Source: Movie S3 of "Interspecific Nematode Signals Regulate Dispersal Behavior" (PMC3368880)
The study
The authors place groups of nematodes on agar, add extracts or synthetic small molecules (ascarosides), and observe how the group moves. Species used include the insect-parasitic Steinernema feltiae, Caenorhabditis elegans and root-knot nematodes.

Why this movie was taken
It is the treated half of a behavioural assay; a separate movie shows the water control. About 300 infective juveniles (IJs, the non-feeding, host-seeking stage) of S. feltiae in 10 µl of water were put on an agar plate, and 2 µl of an aqueous extract of wax worm (Galleria mellonella) cadavers infected with S. feltiae was added to the drop. According to the methods, recording begins once the liquid has soaked into the agar (about 15 min) and lasts 5–10 min. Single panel, seen on the agar surface; no fluorescent marker or stain is described, and the thin wavy pale objects are the nematodes. No clock or scale bar is visible; frame interval and playback speed are not stated.

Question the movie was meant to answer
After exposure to the cadaver extract, how active are the IJs, and does their movement have any consistent direction relative to the place where they were deposited?

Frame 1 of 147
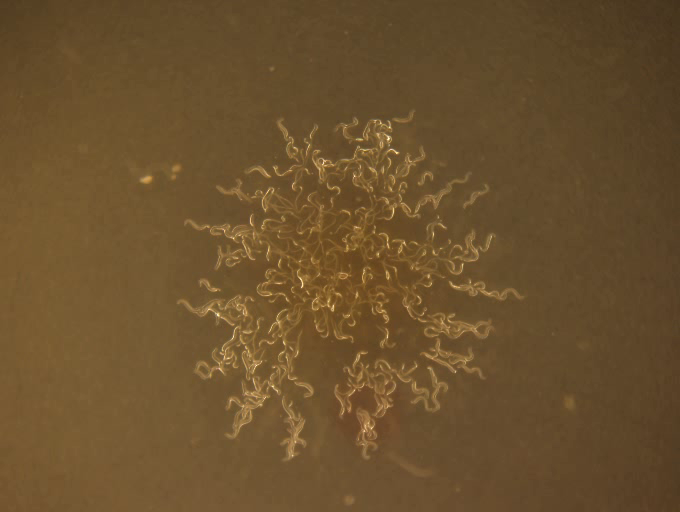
About 300 infective juveniles of S. feltiae lie on the agar where their drop soaked in. These non-feeding larvae live on stored reserves and must find a new insect, so when and where they crawl matters. Body-wall muscles, contracting alternately on the dorsal and ventral sides, send bends along the body, and the thin water film presses the worm to the agar so those bends give thrust. Paired amphid organs in the head carry the main chemosensory neurons; in C. elegans, such neurons detect ascarosides. A spent cadaver full of such secreted signals could tell juveniles that the local food is exhausted. The experiment asks whether cadaver extract makes them active and sends them away from the deposit.

Most juveniles are curved into waves or hooks, the posture of crawling worms, whereas inactive Steinernema juveniles often lie fairly straight; a single frame cannot prove motion. They remain crowded at the centre, but strings and clumps of worms radiate on nearly all sides, with leading individuals pointing outward onto empty agar. Dispersal has probably begun during the soaking period, although the spreading and drying drop could also have carried or gathered worms. Only later positions, compared with the water control, can separate these.

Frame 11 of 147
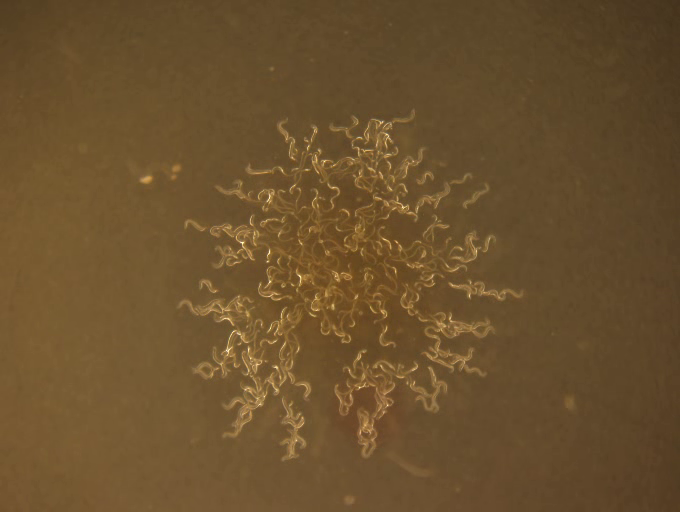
The juveniles are active, and those at the margin already bend as outward crawlers, although they gain almost no ground yet. On nearly every side, marginal bends pass from the outer end of the body toward the deposit. A nematode crawling forward sends its bends from head to tail, so these worms most probably have their heads outward and are pushing away from the drop. In the crowded centre, bodies change curvature and contacts from one frame to the next, with no heading I can follow.

The left string loses its leading juvenile, which parts from the worm behind it and lies alone. Another near the upper left edge straightens. Otherwise the tips stay almost where they were.

Bending gives travel only when a worm can push steadily against its surroundings. In the centre, neighbours and probably a thicker remnant of liquid make bodies slip and collide. At the margin, a thinning film probably pins worms to the agar and to each other. A short or slowly played interval could also hide slow crawling.

The drying drop may have left part of the radial pattern, but it would not make the worms send their bends inward. So outward orientation is visible before outward travel is.

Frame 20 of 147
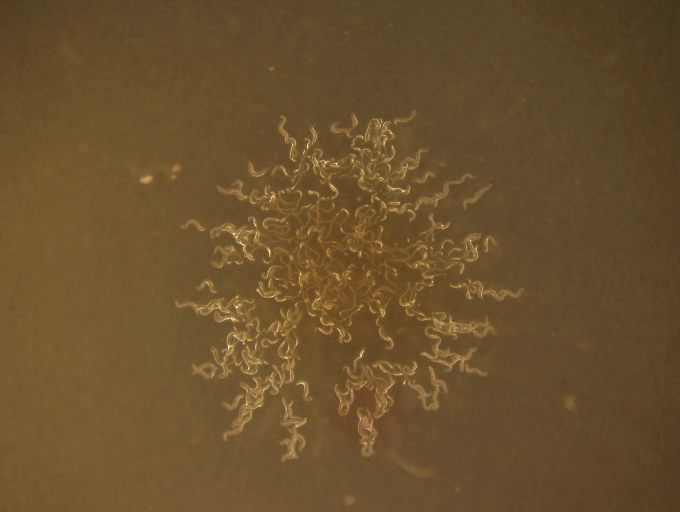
The juveniles keep bending vigorously in the crowded centre, while some at the margin have begun to creep outward. Several leading worms on the left, right and upper edges now reach slightly farther onto bare agar, by up to roughly a tenth of a body length. These shifts point in opposite directions while specks on the agar stay put, so camera drift cannot explain them. A worm straightening its bends could account for some, but the two lone juveniles on the left move both ends outward, which unbending cannot do. Other tips, including the lowest clump, do not advance.

Central worms rearrange much more, crossing and regrouping around a few knots, but they show no common heading and do not empty the centre. Probably wetness and collisions there turn strong bending into little travel, whereas an outer worm has grip and free space ahead but must drag against its film and neighbours.

Marginal bends still pass inward along the bodies, so the first travel follows the heading the worms already had. A chemical cue or simple crowding could produce it; only the water control can separate them.

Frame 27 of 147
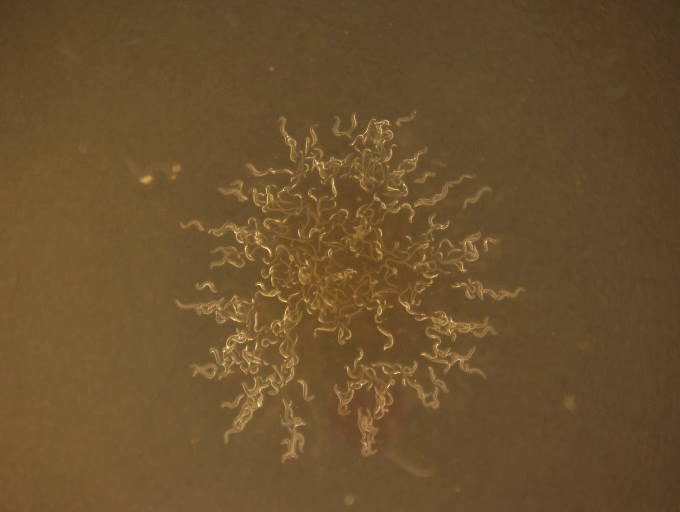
The juveniles stay active, but their bending still gives the group little net travel. In the crowded centre, bodies curl, uncurl and change partners throughout the interval, yet the mass neither thins clearly nor shifts to one side. At the margin, one upper-left juvenile opens from a hook into a longer wave pointing outward, and a few tips on the left and right edges advance very slightly. Most others, including the lower clumps, flex in place, so the creep I described earlier is continuing only weakly and in few worms, although marginal bends still run inward along the bodies as in worms heading out.

The contrast between an oriented margin and a centre without clear heading may reflect what the worms can sense. Because the extract was mixed into the drop, its compounds are probably fairly even in the centre, where they could raise activity without giving direction. Any outward gradient would be steeper at the edge, where the extract diffuses into clean agar. Crowding and the water film could produce the same pattern, so this interval supports activity and outward orientation better than chemically guided dispersal.

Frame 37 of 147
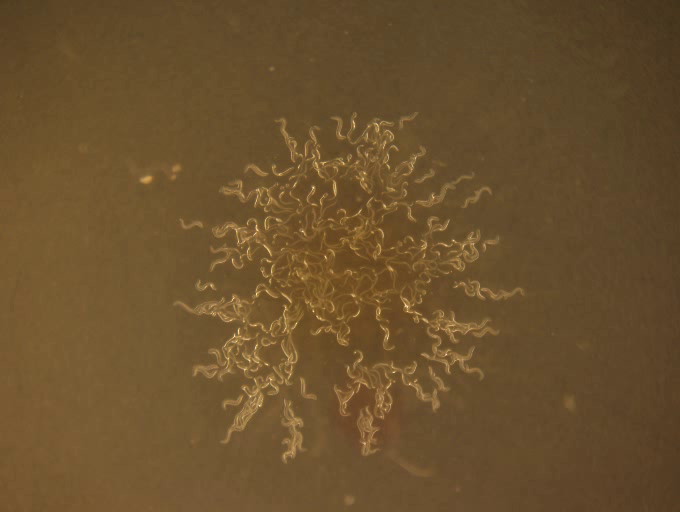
The juveniles are still highly active, but they spend this interval rearranging inside the group rather than leaving it. In the centre, the tight tangle of curled bodies loosens, its worms regroup slightly lower, and a sparser patch opens beside them. Neighbouring juveniles fill and reopen such gaps from moment to moment, so this is local reshuffling and not yet emptying of the deposit.

At the margin, most leading tips gain almost nothing while the bodies behind them flex. The lone upper-left juvenile is an exception: its rear end follows its tip outward. Its bends keep running from the outer end to the inner end, so reversals are not what holds it back. The worm slips instead, each bend travelling back over the agar while the body moves forward only a little. Surface tension probably holds worms to the agar and to each other, and in the centre bends made against moving neighbours produce little thrust. A thinning film may later change their grip. The margin is therefore oriented outward, but poorly geared.

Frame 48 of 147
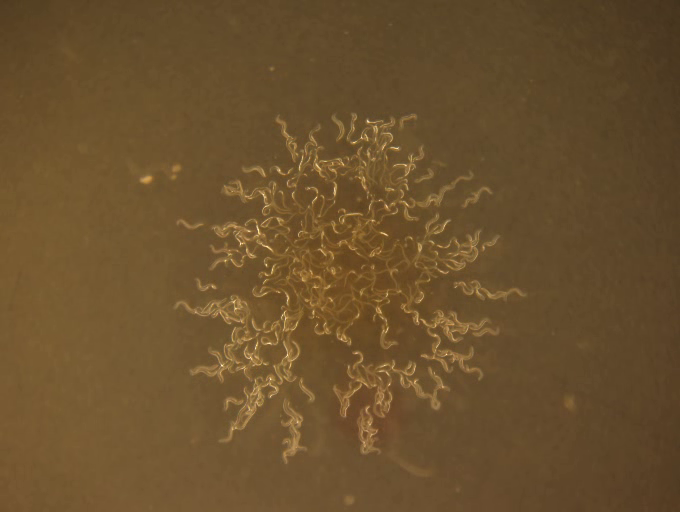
The juveniles keep working hard inside the deposit without leaving it. Right of centre, bodies extend back into the patch that had opened earlier, while the lower tangle relaxes into a looser fan of longer curves. This refilling supports local reshuffling, not emptying.

Body shape and tempo give a clue to why so little travel results. Many central juveniles form open arcs and hooks and change posture within about five frames, whereas marginal ones hold tighter, repeated S-waves and take two to three times as long. In *C. elegans*, waves are long and fast in thin liquid and short and slow on agar, and stretch-sensitive feedback could set this gait to the mechanical load [PMC4277086]. The same feedback probably operates here, implying a wetter centre and a more resistant margin, although collisions could also distort central bodies.

At the edge, the lone upper-left juvenile and a few string tips reach outward very slightly, little more than posture changes could produce within this interval. Most tips stay put, but marginal bends still run inward, so the worms are trying to leave even where they gain nothing.

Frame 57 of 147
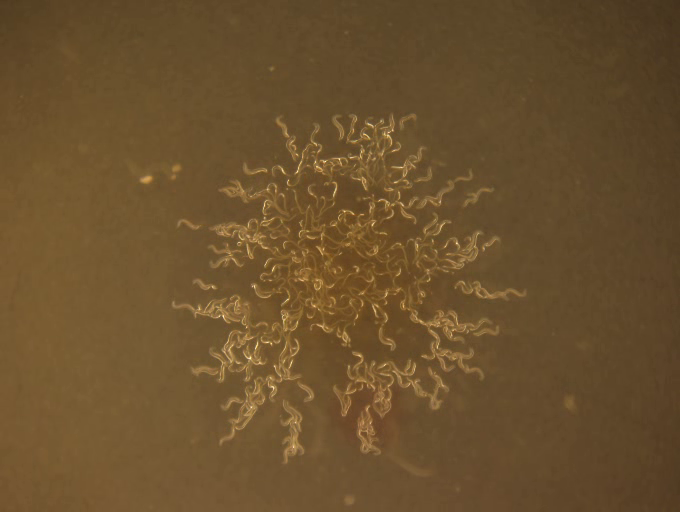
The juveniles sustain their bending, and a few at the margin keep edging outward, though very slowly. Several leading worms on the left gain roughly a tenth of a body length and a few on the right gain less, while the upper and lower tips barely move. Each gain is near the size of a posture change, but small outward gains have recurred on the left and right, with no matching retreat. That slightly favours slow creep over flexing in place.

In the centre, bodies fill more of the sparse patch right of the tangle, and several above it gather into a star-like knot, probably by collision and capillary adhesion. They still share no heading.

Such persistent activity costs these non-feeding juveniles stored lipid, and it would fit a sustained arousing signal in the extract. Handling and wetting can also rouse juveniles, so activity alone does not prove a chemical effect.

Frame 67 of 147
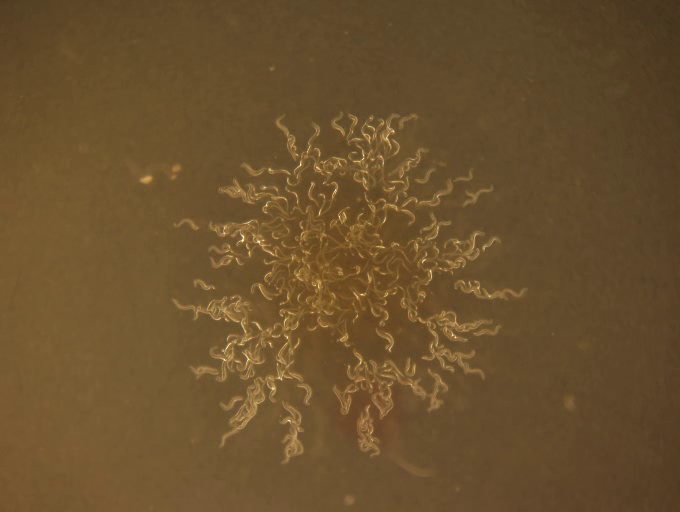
The juveniles remain active, yet the deposit keeps nearly the same outline. In the centre, bodies bend around the star-like knot, which persists while individual worms within it change posture. Contacts there are therefore probably brief, with capillary pull and crowding regathering worms as fast as they slip apart. The sparse gap between the centre and the lower clumps is not crossed, so central juveniles are not yet feeding an outward stream.

Two juveniles lying apart on the left, neither touching a neighbour, test my idea that neighbours hold the marginal worms back. The upper one edges outward by roughly a tenth of a body length; the smaller one hardly moves. Both keep passing bends from the outer end to the inner end. Adhesion between worms thus cannot be the whole restraint, and neither pausing nor reversal explains it. The worms bend slowly and slip, probably because the film grips each body.

Other marginal tips gain almost nothing in this interval, so the outward movement still rests on slow creep by a few worms.

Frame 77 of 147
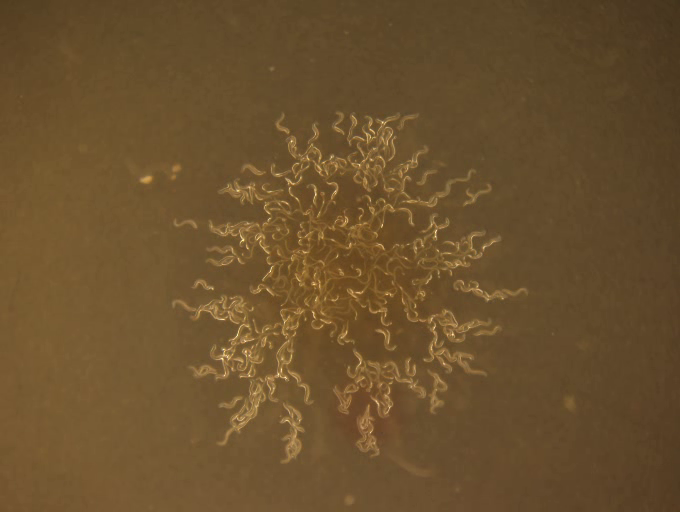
The juveniles remain active, but activity is unevenly shared: central worms re-bend and change neighbours within a few frames, while many marginal worms change shape slowly. The star-like knot loosens into open hooks, supporting the idea that its contacts are brief, and below it several bodies come to lie side by side in long arcs, probably because jostling worms slide into line.

The two lone juveniles on the left gain almost no ground, but they are not paused. Each bend slides a little farther toward the inner end, so these worms are crawling slowly and slipping. A thin film that resists each bend could slow them, or they may be less aroused than the central worms.

Some left, right and upper tips still gain about a tenth of a body length or less, and an upper-left juvenile appears to part from the one behind it. The upper-left loner, first attached to its string, has by now moved its rear end outward by over a third of a body length since it came free. Posture cannot account for that, so outward crawling is real, though slow, and the deposit has not emptied.

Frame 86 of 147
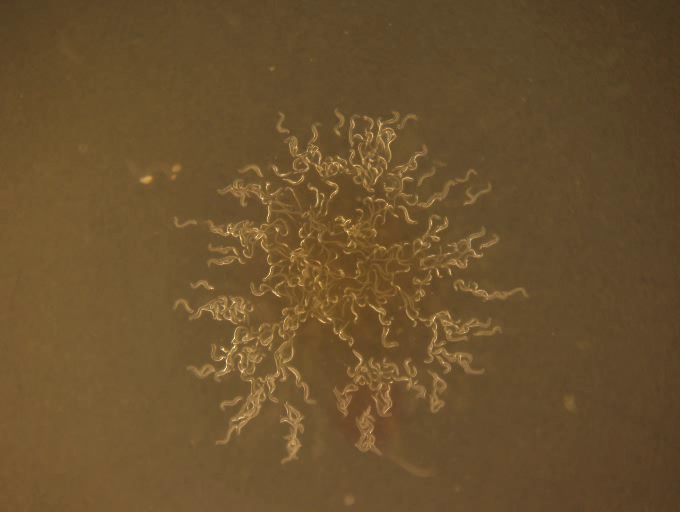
The juveniles keep bending, but almost all the work is spent on regrouping inside the deposit; outward creep is very small. The side-by-side arcs below the centre break up into separate hooks, while bodies above them gather again into a compact knot. Knots that form and dissolve within a few frames fit chance collisions plus capillary pull better than any lasting attraction between worms.

At the lower edge of the centre, one juvenile swings its end toward the lower clump and almost closes the gap between them. This is the nearest thing yet to central worms joining an outer group, but a single bend could produce it.

Most marginal tips hold position, and a few on the right draw back slightly as their ends swing. On the left, the juvenile leading the string below the small loner comes free of the worm behind it, the second leader to part from its string. Marginal bends still pass inward along the bodies on every side. So activity is clear, and the margin is headed outward even while it gains little.

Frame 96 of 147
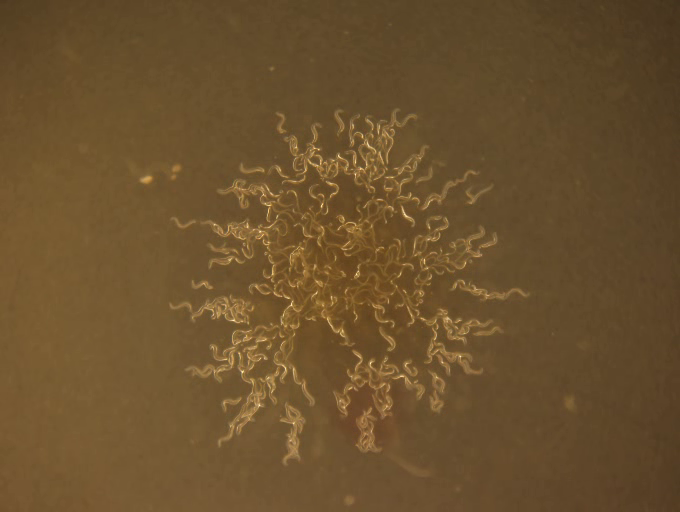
The juveniles go on bending without emptying the deposit. In the upper left of the centre, several nearly straight bodies curl into hooks and open arcs, and a pair above the middle bows into a loop. The knot near the middle changes shape but stays in place, so it outlasts the quick contacts I described and may be held by crowding or a local pocket of liquid. The juvenile that seemed about to reach the lower clump does not cross the gap, so that approach was probably only a bend.

On the left margin, the upper-left loner opens from a hook into a longer wave, extending its tip outward by about a seventh of a body length. Its rear end barely shifts in this interval, so most of this gain is unbending; but that rear end now lies almost half a body length beyond where it came free, so the worm crawls in small steps of reaching and drawing up. Its small isolated neighbour passes bends along its body but gains nothing. A few right-hand tips also gain slightly, while the lower tips hold. Outward movement is slow and clearest in a few marginal worms.

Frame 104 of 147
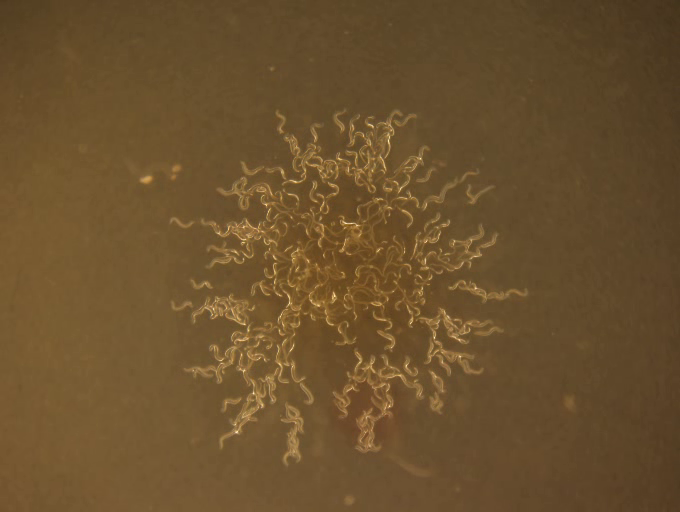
The juveniles keep flexing inside the deposit, and the margin gains little in this interval. Above the middle, the looped pair opens into two separate waves. Near the right edge of the centre, a closed ring of bodies loosens, and a nearby straighter juvenile bends into a hook. These reversals of shape without a change of place fit bending that yields little thrust. The knot near the middle stays put while its worms shift, which supports something local holding it, such as crowding or a liquid pocket.

The upper-left juvenile that had straightened now bends again, but its tip keeps the ground it reached and its rear end is drawn up behind it. The earlier extension was therefore the first half of a step, not posture alone. Its rear now lies about half a body length beyond where it came free. Elsewhere, tips swing in and out by less than a tenth of a body length, and the longest right-hand string shortens a little, as heads sweeping from side to side would do. Marginal bends continue to run inward on nearly every side.

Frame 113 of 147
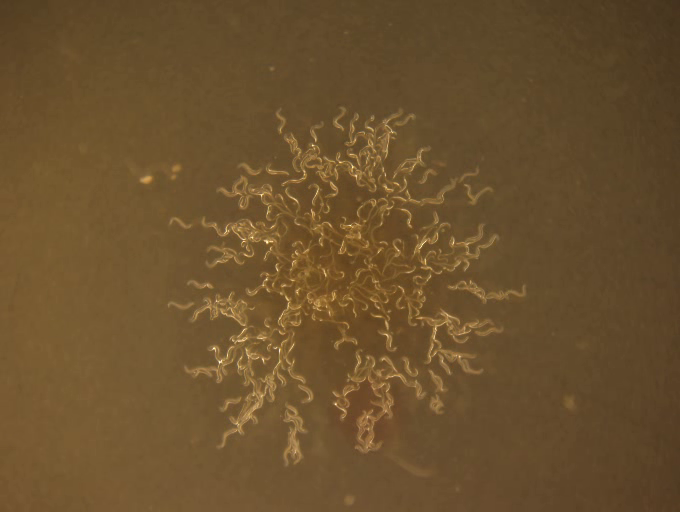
The juveniles stay active, and some at the edge of the centre now lie in line with the outer strings, while the margin advances only slightly. At the upper right of the centre, one body stretches out until it nearly touches the inner end of an outer string, making an almost continuous file; at the upper left, several bodies also come to lie more radially. Capillary pull could draw worms into such files, or juveniles could be following wet tracks left by those ahead. Either would make a path outward, but I see no worm travel along one.

Deeper in, bodies right of the middle open into a loose fan, while the knot beside them stays in place, still fitting crowding or a local liquid pocket. On the left, the lone juvenile that led the lower string reaches out by about a seventh of a body length, mostly by unbending, and the upper-left loner draws its rear end up again. A few upper tips also gain slightly. These small gains on different sides agree with the inward-running bends, so the margin is still creeping outward.

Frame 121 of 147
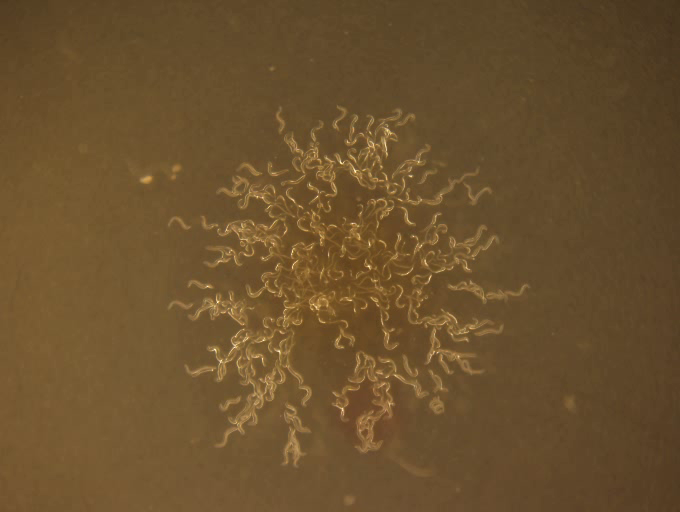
The juveniles keep bending, but the files seen last time carry no central worms away. At the upper right of the centre, the looped bodies open and then bunch side by side near the inner end of the outer string, and none moves out along it. The loose fan right of the middle breaks into hooks, while lower down several bodies come to lie across the radial direction. This weakens my hint of alignment within the centre: jostling and capillary pull probably make and undo such order in any orientation.

At the margin, the upper-left juvenile bows into a hook with little change of place, and a lower-right one curls almost into a ring, so these worms are active but gain no ground. The longest right-hand string extends by roughly a tenth of a body length, a gain small enough for unbending to explain in this interval alone. The gap above the lower clumps stays uncrossed. The centre thus shows activity without dispersal, while the margin, with its bends still running inward, shows slow outward crawling.

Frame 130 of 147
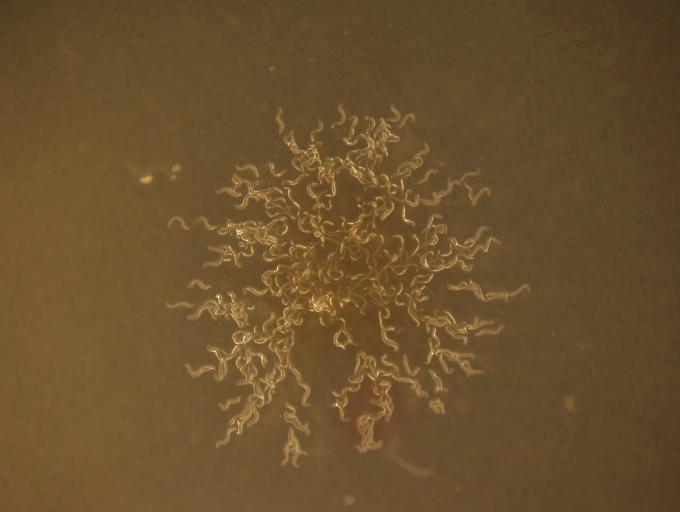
The juveniles still spend most of their bending on rearranging within the deposit. The knot near the middle loosens: several of its bodies open into hooks and a sparser patch appears just below, though a small core stays in place. Its members are therefore exchanged while something local, such as crowding or a liquid pocket, still holds a few. A tighter tangle at the lower edge of the centre also persists while its worms shift.

At the left margin, a second juvenile comes free of the upper string and lies in line behind the upper-left loner, about a quarter of a body length farther in. Both its ends move outward, so it is crawling, not only flexing. It could be following a wet or chemical track, or simply sharing a radial path. Nearby, the lone leader of the lower string straightens its wave and its tip gains slightly, as unbending alone would produce. Bodies on the lower left curl into a ring, so flexing is not confined to the wet centre. The longest right-hand string holds its place, and no worm crosses to the lower clumps. The worms released from the knot show no shared heading, but strings at the margin are shedding their leading worms outward.

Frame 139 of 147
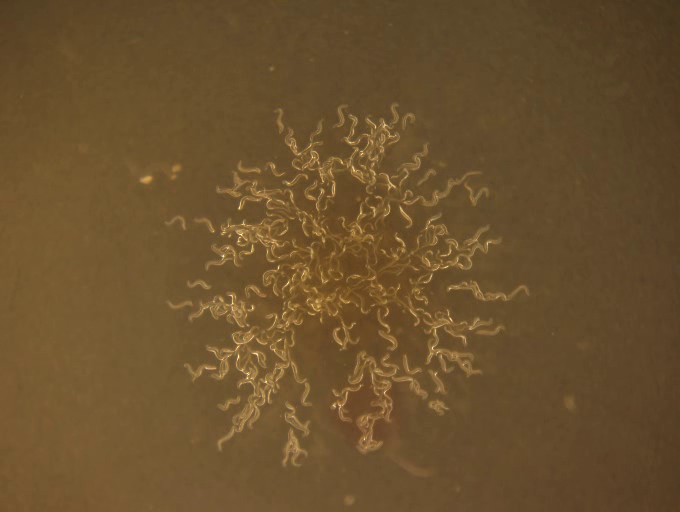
The juveniles continue to bend, and the worms right of the middle now line up. Loose hooks there stretch into long, shallow waves lying side by side, forming a file that runs from the centre toward the right-hand group. The file persists through the later part of the interval, so it is more than a passing contact. Worms pressed together in a shared film tend to fall into step, and capillary pull probably helps; following a neighbour's wet track is also possible. The outer end of that group does not advance, so the file is not yet an exit route.

A sparser patch opens beside the file as bodies gather above it, again redistribution rather than emptying. The tangle at the lower edge loosens somewhat, so it too is less firmly held than I suggested. At the left edge of the centre, one juvenile comes free and lies alone between the centre and the outer strings. Farther out, the upper-left loner gains a little as its posture changes, and the juvenile behind it moves both ends outward by about a tenth of a body length. Most other tips gain little, but marginal bends still run inward, so slow outward crawling continues on the left.

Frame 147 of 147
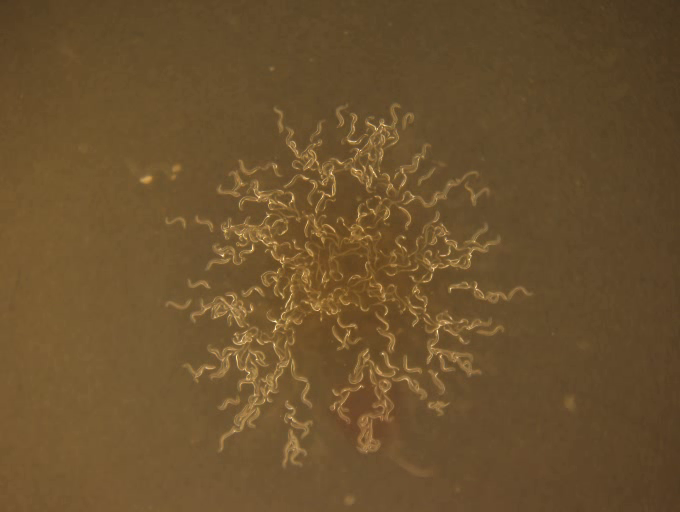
The juveniles end the movie still bending strongly, with most still inside their deposit but the margin farther out than it began. The file right of the middle breaks into separate hooks and short waves without delivering worms outward, so I gave its persistence too much weight. Meanwhile, a sparse patch opens in the middle, bordered by several long, gently curved bodies. Such shallow bends fit the wetter, low-resistance centre I proposed. Its former occupants have probably shifted toward the rim of the centre, but earlier gaps refilled, so this need not be the start of emptying.

The longest right-hand string gains only a sliver in this interval, and the gap above the lower clumps stays uncrossed. Since the first frames, however, the upper-left loner has moved both ends outward by about 0.7–0.8 of a body length, other free left-hand worms and several upper tips by about 0.4, and right-hand tips by about 0.2–0.35. The lowest clump has drawn slightly inward. Together with bends that ran inward on most sides throughout, this shows slow crawling away from the deposit in several directions. The centre stays occupied, so this is the edge of a dispersal, not a mass departure; whether extract caused it needs the water control.

